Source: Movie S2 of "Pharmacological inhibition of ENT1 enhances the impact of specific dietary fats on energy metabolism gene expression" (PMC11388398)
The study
The authors use the amoeba Dictyostelium discoideum to ask whether the equilibrative nucleoside transporter ENT1, which moves adenosine across membranes, affects how cells respond to two medium chain fatty acids, decanoic and octanoic acid. They made mutants lacking one, two or all three of the amoeba's ENT1-like genes, and put the human protein into the triple mutant.

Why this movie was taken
It follows the tagged human protein in live cells. The cells are the triple mutant (ent1 3-) expressing human ENT1 fused to GFP; no fatty acid treatment is mentioned for this movie. Left panel: bright-field. Right panel: GFP-huEnt1 fluorescence (green), showing where the tagged protein is, in the same field. The printed clock runs from 0.0 to 327.5 s over 132 frames, so about 2.5 s per frame. Scale bar 10 µm. Movie S1 has almost the same caption; this file is numbered as the second.

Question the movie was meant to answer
Where in a living cell is the GFP-tagged human ENT1 found, and does its distribution change over time?

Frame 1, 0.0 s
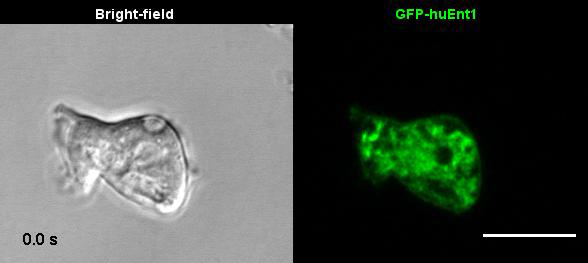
The system is a single Dictyostelium amoeba that lacks all three of its own ENT1-like genes and relies on human ENT1 fused to GFP. ENT1 is a multi-pass membrane protein that lets adenosine move down its concentration gradient, so the membrane it occupies determines which compartments it can connect. In human cells it works largely at the plasma membrane, though intracellular pools are also reported. No fatty acid is mentioned here, so the movie probes where the transporter sits and whether that pattern holds as the cell crawls and traffics membrane.

At the start the cell is attached and elongated, with a broad, rounded end and a narrower, ragged end, but one frame cannot tell which end leads. Most GFP-huEnt1 lies inside, in an irregular meshwork with brighter patches near both ends, and only a faint signal follows the cell edge. This suggests internal membranes, perhaps ER with endosomal or Golgi compartments, but without a second marker the organelle is a guess. A round compartment nearly 2 µm wide excludes the protein and could be a vacuole or the nucleus. The clear vesicle in bright-field, against the cell edge, is a different structure, probably a contractile vacuole bladder or macropinosome, and has no strong GFP ring.

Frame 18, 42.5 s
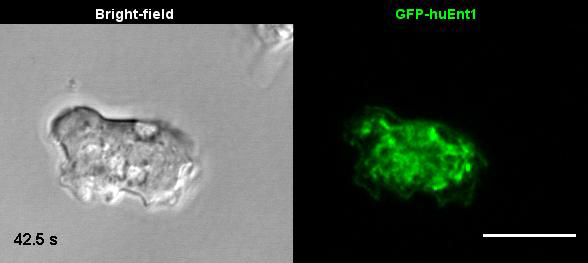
The amoeba is remodelling its surface without clearly moving off, and this exposes a plasma-membrane pool of GFP-huEnt1. The narrow end puts out thin projections, whose outlines carry faint signal around nearly empty interiors by 15–20 s. They form a cup-like ruffle by about 27 s and fill out into a rounded lobe by 42.5 s. Small ruffles along the lower side and at the opposite end have the same faint outline. Actin polymerisation probably drives these protrusions and initially excludes organelles; bright internal membranes enter the growing lobe by 35 s. The cup could be a macropinocytic ruffle, but no sealed vesicle can be followed from it.

The meshwork rearranges between frames yet remains much brighter than the surface, so the overall partition holds. The round excluded compartment is no longer distinct, perhaps having left the focal plane. The clear vesicle persists beside the cell edge without a strong GFP-huEnt1 rim, so no discharge is evident.

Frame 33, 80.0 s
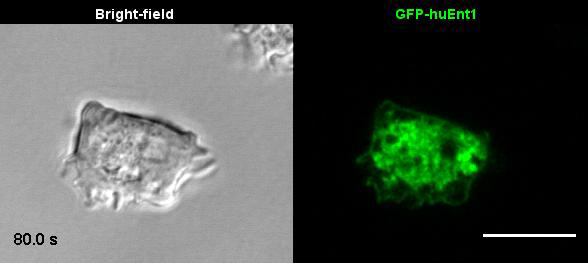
The amoeba is trading one protrusion for others, and GFP-huEnt1 stays divided between a bright interior and a faint surface. The rounded lobe has flattened by about 55 s, leaving a small spike that broadens into a corner. Meanwhile, the lower side spreads thin, largely organelle-free lobes, clearest at 60–75 s, and narrow projections form at the opposite end. The faint outline follows the membrane through these changes, supporting a genuine plasma-membrane pool.

The clear vesicle at the cell edge narrows by 60 s, is a speck at 67.5 s and is gone by 75 s. This fits a contractile vacuole expelling water, although drift out of focus is possible. A bright GFP-huEnt1 patch lies against one side of it at 45–57.5 s, but there is no complete rim, so whether its membrane carries transporter stays open.

Bright membranes gather at both ends at 50–60 s, then mainly at the end with narrow projections. Beside them, a compartment about 2 µm wide excludes GFP-huEnt1 by 80 s and matches a smooth bright-field oval visible from about 62 s onward. That is the usual size of a Dictyostelium nucleus [PMC11816917], so it is probably the nucleus, with a vacuole less likely.

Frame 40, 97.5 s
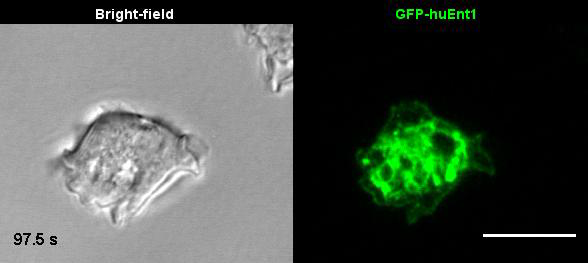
The amoeba keeps testing its surface in several directions without clearly travelling. The corner smooths into a dome by 85 s, and from about 90 s a thin lobe rises from the same side. Meanwhile, the narrow projections become a flattened, ruffled sheet. Both new extensions have a faint GFP-huEnt1 outline and a nearly empty interior, so the plasma-membrane pool extends over fresh protrusions, probably actin-driven, while the bright organelles stay behind.

The whole cell brightens by about a fifth between 80 and 90 s, and outline and interior rise together. A change of focus or detection would do this; new protein, or transfer to the surface, would not be expected to in seconds.

Inside, GFP-huEnt1 now outlines compartments. The large excluded compartment blurs at 85 s, then returns sharply, about 2–2.5 µm across, within a thick, uneven band of bright membrane by 92.5–97.5 s. Its size and surround would fit a nucleus wrapped by nuclear envelope and ER, but a vacuole remains possible. Several rings about 1 µm wide also appear, perhaps endosomes carrying the transporter or vesicles enclosed by labelled ER. Because they change between frames, movement through the focal plane could explain them.

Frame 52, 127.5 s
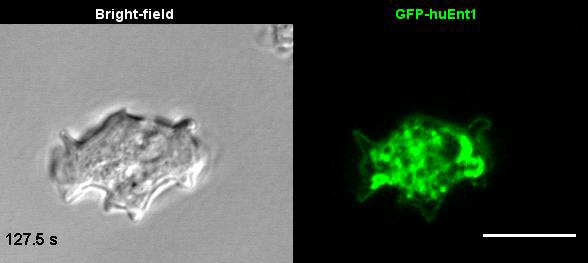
The amoeba is drawing itself out between several competing protrusions, with no single leading edge. By 127.5 s, slender projections mark the corners and the lower edge has become two concave bays, as expected if cortical tension pulls membrane inward between anchored points, though adhesions are not labelled. The lower lobe rounds out by about 112.5 s, then narrows to a point, while the thin upper lobe flattens. All keep the faint GFP-huEnt1 outline.

Bright internal membranes now move into the formerly empty ruffled sheet: strands and patches enter at 107.5–112.5 s, then form a dense mass and finally thick curved bands. Organelles probably follow once the dense actin there loosens, so this is relocation of the internal pool, not delivery to the surface.

The large excluded compartment keeps its place and approximate size throughout, favouring a nucleus over a filling and emptying vacuole. Its uneven border, brightest toward the former sheet, suggests neighbouring membranes contribute alongside any nuclear envelope. The smaller rings remain transient.

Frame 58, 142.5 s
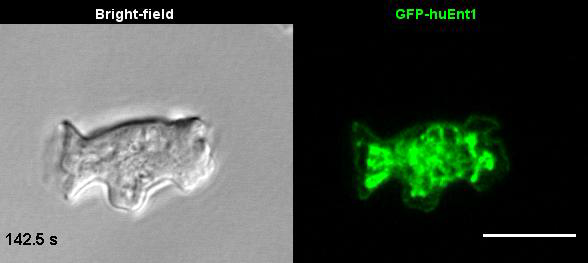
The amoeba is spreading a new thin sheet at the end with the bright curved bands, while its opposite end stays in place. A faint GFP-huEnt1 outline moves about 1.5 µm outward there, clearest at 140–142.5 s, and the hooked projection beside it widens into a nearly empty lobe. Actin polymerisation probably drives both, with the surface transporter present on the new extensions and the bright organelles still behind.

The lower point rounds into a blunt lobe, and labelled internal membranes enter its base from 130 s without filling its tip. The upper edge smooths into an arc, perhaps as a local anchor or ruffle lets go. At the stationary end, bright membranes gather into thick, fan-like bands behind a dim rim, so the internal pool is again regrouping.

The large excluded compartment coincides with a smooth, round bright-field body just over 2 µm across at 130–137.5 s, which supports the nucleus. By 140 s the dark space has narrowed, and at 142.5 s only smaller dark spaces remain near the upper edge while the round body is no longer clear. The nucleus has probably left the focal plane, and the small spaces may be vesicles.

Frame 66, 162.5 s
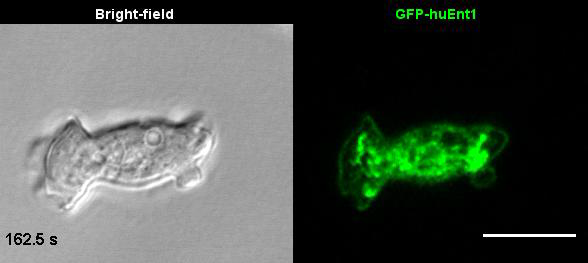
The amoeba is shifting its protrusive activity to the end that had been stationary. A faint GFP-huEnt1 outline there advances about 1.5 µm as a broad curved sheet, probably actin-driven. The fan-like bands behind it break into smaller strands and patches by 150 s, so the internal pool is again rearranging rather than filling the leading rim. Meanwhile the lower lobe is withdrawn by about 152 s, and the opposite end narrows to a thin flap plus a small rounded, bleb-like knob, both faintly outlined, while bright membranes compact behind them.

Beside the upper edge, a clear round vesicle emerges in bright-field from 145 s and reaches about 2 µm. It matches a space lacking GFP-huEnt1, one of the small dark spaces seen at 142.5 s, and is probably a contractile vacuole refilling, though focus may contribute. Part of its border brightens at 152.5 s but not persistently, and on average the zone around it is no brighter than other parts of the cell, so adjacent membranes may supply that signal.

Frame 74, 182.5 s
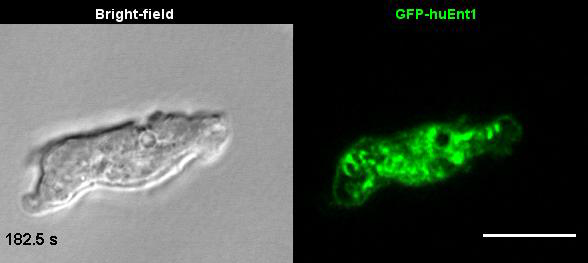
The amoeba is consolidating one end and extending the other, and its internal GFP-huEnt1 follows each change late. The broad curved sheet barely advances. By 170–172.5 s bright strands and rings about 1 µm wide enter it, while its upper horn smooths away, consistent with organelles moving in as the actin-rich zone loosens.

At the opposite end, the thin flap sharpens into a spike at 175 s, then widens into a faintly outlined lobe about 1.5 µm beyond its earlier limit. The bleb-like knob beside it shrinks over the same period, probably as actomyosin cortex re-forms beneath it. The compact bright mass behind splits by 182.5 s into strands and short bars reaching the lobe's base, so the tip again carries only surface transporter.

The clear vesicle persists near 1.6–2 µm and matches a sharply defined GFP-huEnt1-free space, without evident discharge. Bright membrane flanks it unevenly, supporting neighbouring organelles rather than a labelled vesicle membrane.

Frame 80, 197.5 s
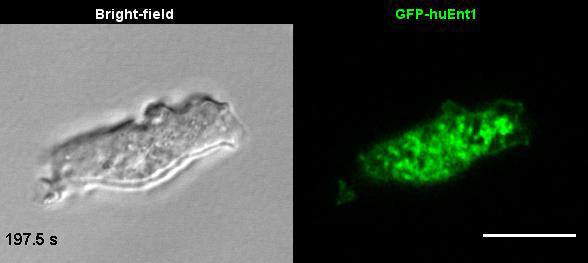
The amoeba is polarising more clearly: the end that held the broad curved sheet becomes a retracting tail, while the opposite end widens into a probable front. Labelled organelles condense into a bright mass at the tail's base by 187.5 s, then disperse as the cell body draws in by nearly 3 µm. A thin tail is left behind with only faint GFP-huEnt1 outlines. By 197.5 s it looks cut off in fluorescence, but bright-field shows it close to the body, so the connecting neck may lie outside the focal plane. Rear actomyosin contraction, probably against a lingering adhesion, would explain this.

At the front, a faintly outlined sheet spreads between two corners, and a nearly empty lobe grows from the upper edge, so surface transporter again covers the protrusions while bright membranes trail behind.

The clear vesicle is still present at 185 s but gone from both channels by 187.5 s. That fits rapid contractile-vacuole discharge, though focal drift remains possible. At 185 s bright membrane surrounds most of it for a single frame, so a labelled bladder, or labelled tubules pressed against it, cannot be excluded.

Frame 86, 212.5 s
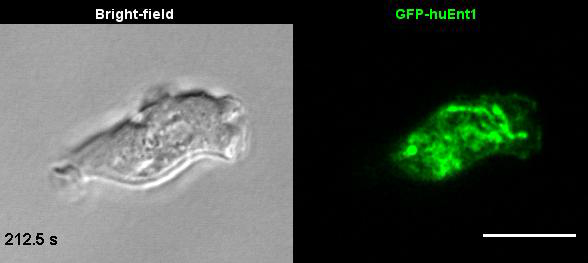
The amoeba is now moving front-first: its tail is pulled in while its front creeps forward. In bright-field the tail draws about 2–2.5 µm toward the body and becomes a tapered stalk, confirming that the fragment that looked severed was still attached. Its faint GFP-huEnt1 outline fades by about 205 s and organelle signal recedes from the stalk, probably because the tail lifts out of focus as rear actomyosin contracts against a weakening adhesion. At the front, a faintly outlined, ruffled sheet gains a little over 1 µm.

Bright membranes fill the once nearly empty upper lobe from 202.5 s, and by 212.5 s form a continuous arc several micrometres long, running under the upper edge and into the front. ER sheets could look like this, but so could the tubules that link contractile-vacuole bladders [PMC7262877], and no marker here separates them. The arc sits inside the dimmer outline, so this is not surface delivery. At the rear, a broad bright patch breaks up, and a compact spot is present by 210 s, perhaps a clustered endosome or a membrane seen edge-on.

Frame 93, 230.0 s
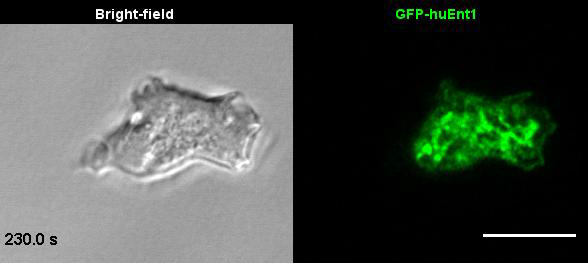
The amoeba continues front-first, now pulling its rear in faster than its front advances. In bright-field the tail tip moves roughly 3 µm toward the body and the stalk shortens into a rounded knob, probably as actomyosin contracts against a yielding adhesion. The front gains about 1.5 µm, so the cell shortens overall. GFP-huEnt1 faintly outlines the scalloped front, its sharpening upper corner and, by 230 s, a ruffle on the upper edge near the rear. The tail knob shows almost no signal, probably because it sits outside the focal plane.

The long arc thins by 215 s and is gone by 217.5 s, replaced by short bars near the front. By 225–230 s these have given way to a thick, branched network extending forward, still inside the faint outline. Total signal falls by about a fifth by 220 s and is back by 230 s while the outline stays steady, so part of this change is probably organelles passing through the focal plane rather than membrane remodelling or bleaching. ER, contractile-vacuole tubules or endosomal tubules could all form such a network.

The compact rear spot persists and moves forward with the body, favouring a real organelle cluster over an edge-on membrane. It becomes irregular by 225 s, then resolves into several spots, perhaps clustered endosomes.

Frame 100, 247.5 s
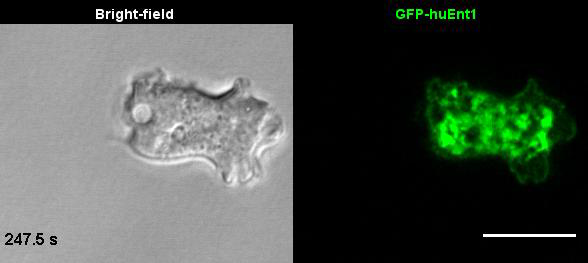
The amoeba finishes taking up its tail and puts its effort into new protrusions. The rear knob is drawn in by about 240 s, leaving a blunt rear and a thin trailing strand, perhaps a retraction fibre; the rear then slows, as expected once an adhesion gives way under actomyosin tension. The front gains about 2 µm, and a rounded lobe grows beneath it. This lobe, the front flap and a ruffled rear corner carry faint GFP-huEnt1 outlines, so the surface pool again covers fresh extensions. A bright patch enters the base of the rear corner by 240 s, while front membranes stack behind the leading sheet.

The clear vesicle near the rear swells from about 1.2 to 2 µm without a strong GFP rim, probably a refilling contractile vacuole. A separate excluded compartment, sharpening to about 1.5–2 µm, matches a round bright-field body, perhaps an endosomal vacuole or the nucleus. The rear spots merge into a coarse mass and can no longer be followed individually.

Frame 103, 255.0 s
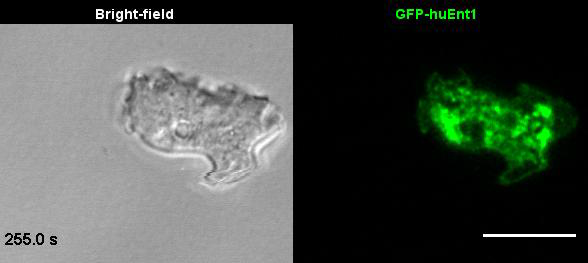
The amoeba empties its rear vesicle while its front stalls and its lower lobe changes direction. The clear vesicle, still about 2 µm wide at 250 s, is gone by 252.5 s as labelled membranes occupy its former region. Loss within one frame interval, after the earlier swelling, strengthens the case for a contractile vacuole discharging, although defocus is not excluded. A faintly outlined flap appears beside the rear by 250 s, before the vesicle disappears, and enlarges by 252.5 s, so discharge did not start it; local cortical weakening or actin growth may have.

The lower lobe rounds into a single tip, then bends rearward into a flattened flap by 255 s. It keeps its GFP-huEnt1 outline while internal membranes crowd its base. The upper projection subsides, and bright membranes remain stacked behind the front.

The excluded compartment broadens to roughly 2–2.5 µm and still matches the round, refractile-edged bright-field body. That favours a vacuole slightly over a nucleus, without settling it.

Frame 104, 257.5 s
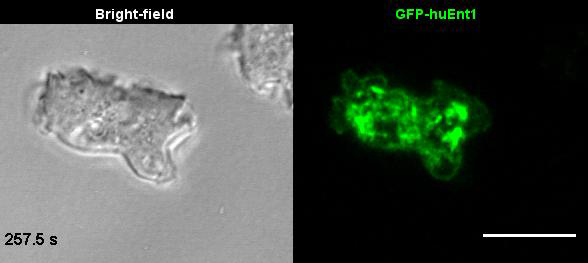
The amoeba rounds out its lower lobe while its front stays stalled. The roughly 9 µm displacement of the whole cell is not migration: its shape is largely kept, a neighbour enters the field, and the implied speed of over 3 µm/s is far beyond amoeboid crawling, so the field was probably recentred.

Relative to the body, the rearward-bent flap becomes a blunt, dome-shaped lobe with a faint GFP-huEnt1 outline and a nearly empty tip. Actin growth or cytoplasmic pressure could fill it out this fast, while labelled organelles again stop at its base. Behind the front, the stacked membranes condense into two compact masses, and the rear mass breaks into short bars.

The excluded compartment stays in place as a dark space close to 2 µm wide, so a real organelle is still there. Its outline becomes less round and the matching bright-field body smaller and less sharp, probably through refocusing with the field shift. The neighbour shows only about a hundredth of this cell's GFP-huEnt1 signal, suggesting that expression varies between cells, although it is only partly in view and may lie outside the focal plane.

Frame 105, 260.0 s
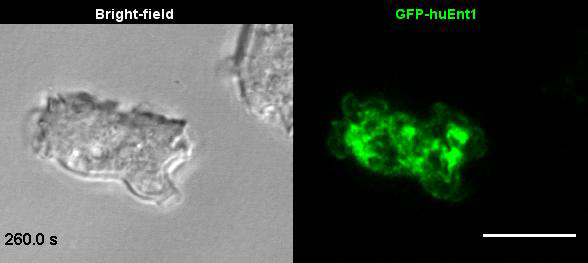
The amoeba reshapes its lower lobe rather than travelling: cell and neighbour shift together by about 2.6 µm, supporting the earlier reading that the field was being recentred. Relative to the body, the dome broadens and skews toward the front, ending in a blunt corner in bright-field. Its faint GFP-huEnt1 outline follows this change, so the surface pool again covers a remodelled protrusion. Local actin growth on one side, or slackening on the other, could turn the lobe this quickly. A strand from the lower front mass now reaches its base, but the tip remains dim.

Behind the front, the two compact masses persist, making a momentary overlap of membranes less likely. The short rear bars give way to a coarse band and meshwork, and a compact patch about 1 µm wide appears mid-cell; reorganisation or a change of focal plane could explain both. More of the neighbour is visible and it is still nearly unlabelled, modestly strengthening the case for uneven expression.

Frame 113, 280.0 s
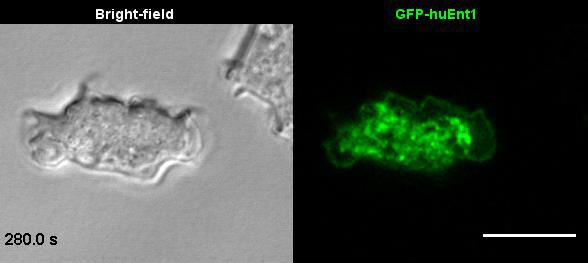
The amoeba gives up its lower lobe and builds at both ends instead. The lobe sinks into the body by about 267.5 s, leaving a small point that broadens into a shallow shoulder, probably as its actin support disassembles and the cortex tightens. The front then bulges about 1 µm into a rounded, nearly empty lobe, clearest from 277.5 s. The rear narrows, puts out a thin horn and rounds into a knob about 3 µm wide. Faint GFP-huEnt1 outlines the front lobe and the knob, so the surface pool again covers new shapes.

Behind the front, the two compact masses join into a branched cluster beside a ring just over 1 µm wide at 267.5–272.5 s, perhaps an endosome. They condense by 277.5 s into a curved band along the lobe's base. Mid-cell, dark spaces give way to dense, fine-grained signal by 267.5 s; a focal shift toward an ER-rich layer could explain this. The neighbour remains nearly unlabelled.

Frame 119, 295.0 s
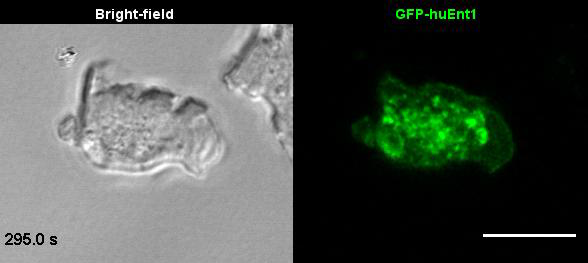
The amoeba is now genuinely crawling front-first: its front gains about 2 µm and its rear about 3 µm while the neighbour stays nearly in place, so this is not field recentring. The front lobe skews into a sheet with a pointed lower corner, probably by actin growth. It remains nearly empty, with a faint GFP-huEnt1 outline, while the bright band at its base advances behind it and splits into two patches by 295 s.

At the rear, labelled strands leave the knob after about 287.5 s, and the knob shrinks to roughly 2 µm, dim and faintly outlined. Organelles are thus drawn forward as the tail is taken up, probably by actomyosin contraction. Above it, the horn rises into a steep, thinly outlined flap.

A labelled ring about 2.5–3 µm across emerges at the knob's base from 292.5 s, partly overlapping a refractile bright-field body. It may be an endosomal vacuole or the nuclear envelope; focus could explain its appearance.

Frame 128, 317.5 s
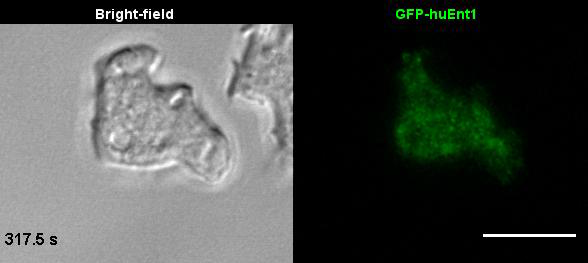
The amoeba takes up its last tail knob and splits its protrusive effort between the front and the former rear flap. The knob shrinks to a nub by 305 s and is barely visible by 317.5 s. The flap thickens and rises about 2 µm into a rounded lobe, probably by actin growth or cytoplasmic pressure, as fine labelled membranes enter its base. The front narrows and angles downward, gaining only about 1 µm.

The two bright patches behind it join into a straight band by 302.5–305 s, perhaps stacked ER. By 310 s that band and the meshwork have faded into weak, grainy signal across the body. Bright-field texture changes too, so a focal shift, perhaps with bleaching, is likelier than transporter leaving organelles; the surface-to-interior partition cannot be judged well here.

The rear compartment remains as a dim-centred ring, increasingly matching a round bright-field body. That supports a real vacuole or nucleus.

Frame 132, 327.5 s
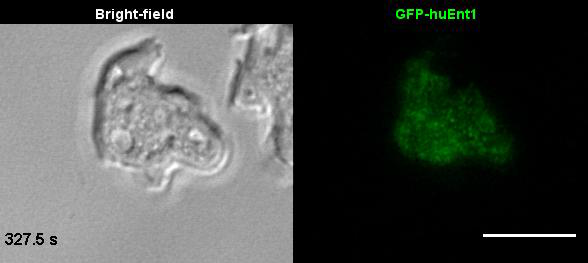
The amoeba keeps changing protrusions without net travel: the upper lobe flattens into a thin, hooked flap, the front rounds and draws back about 0.5 µm, and a crooked projection appears on the lower edge by 325 s, reaching roughly 2 µm by 327.5 s. Rapid actin growth probably builds the projection, though a bleb is possible. Little GFP-huEnt1 is visible in it or the flap, so surface transporter there may lie outside the focal plane.

Internal signal dims further until 322.5 s, then returns by 327.5 s to about its 317.5 s level, with patches and a short band near the lower edge at 325 s. This partial recovery makes bleaching an unlikely main cause of the fading and favours focus. The round rear body sharpens in bright-field while its labelled rim becomes less distinct, leaving vacuole versus nucleus unresolved.

Overall, GFP-huEnt1 remains predominantly on changing internal membranes, with the weaker surface pool seen earlier; no sustained redistribution between them is evident.

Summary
This Dictyostelium amoeba lacks its own ENT1-like genes and carries GFP-tagged human ENT1, a transporter known to move adenosine down its gradient. The membrane it occupies sets which compartments it can connect. Throughout most of the movie, GFP-huEnt1 is brightest on a shifting internal meshwork, which could combine ER, endosomes and contractile-vacuole tubules, and faint along the cell edge. A large compartment about 2 µm wide that excludes it, sharpest at 92–137 s, is probably the nucleus, by size [PMC11816917] and its smooth bright-field body.

Until about 185 s the cell extends and withdraws competing protrusions, probably actin-driven, with little net travel. New lobes first show only a faint outline; bright organelles often enter seconds later. From about 187.5 to 247.5 s the cell polarises, drawing in its tail and advancing its front, and its centre moves about 8 µm. The jumps at 257.5 and 260 s are probably field recentring. It crawls again at 280–295 s, then redirects its protrusions. A probable contractile vacuole disappears by 75, 187.5 and 252.5 s. Total signal rises at 80–90 s, dips at 220 s, fades from about 305 s and partly recovers by 327.5 s, so focus matters more than steady bleaching.

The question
The movie answers this partly. GFP-huEnt1 lies mainly on internal membranes, with a weaker pool at the cell edge, probably plasma membrane. The 0 s frame shows the dominant interior, while 142.5, 212.5 and 260 s also show faintly outlined protrusions. The outermost half-micrometre stays at roughly a quarter to a third of the interior's typical brightness from 0 to 275 s, and rises only slightly later as the interior dims, so no sustained transfer is evident. The internal pattern does change within seconds, from fan-like bands (142.5 s) to a long arc (212.5 s) to compact masses (260 s), with focus contributing. The weak, grainy signal after about 310 s cannot test the partition well. A companion movie (S1) shows the same bright interior and faint edge in several cells. Without organelle or surface markers the compartments remain unidentified here, and localisation does not show that the transporter works.

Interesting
1. Labelled organelles lag behind new protrusions (35, 107.5 and 202.5 s). Dense actin may exclude them until it loosens. The lag is fairly certain, its cause less so. Test: image GFP-huEnt1 with an actin reporter such as LifeAct-mCherry, then add latrunculin.

2. The clear vesicle swells and vanishes (145–187.5 and 230–252.5 s) without a persistent GFP-huEnt1 rim, yet bright membrane often lies against it and surrounds most of it at 185 s. The authors' caption for the companion movie lists contractile vacuoles among the labelled sites. The transporter may therefore sit on the tubules of that system more than on the swollen bladder, where a thin membrane would be hard to see. Confidence is low. Test: co-express dajumin-RFP in hypo-osmotic medium with fast z-stacks.

3. The internal pool forms transient arcs, bars and rings (212.5, 230 and 267.5–272.5 s). These could be ER sheets, contractile-vacuole tubules, endosomes, or ER retention of an overexpressed human protein, leaving less transporter at the surface. The changing pattern is clear, though the signal dip at 220 s shows that focus contributes; its meaning is uncertain. Test: co-label with calnexin, dajumin and endosomal markers, vary expression level, and compare surface biotinylation with adenosine uptake.

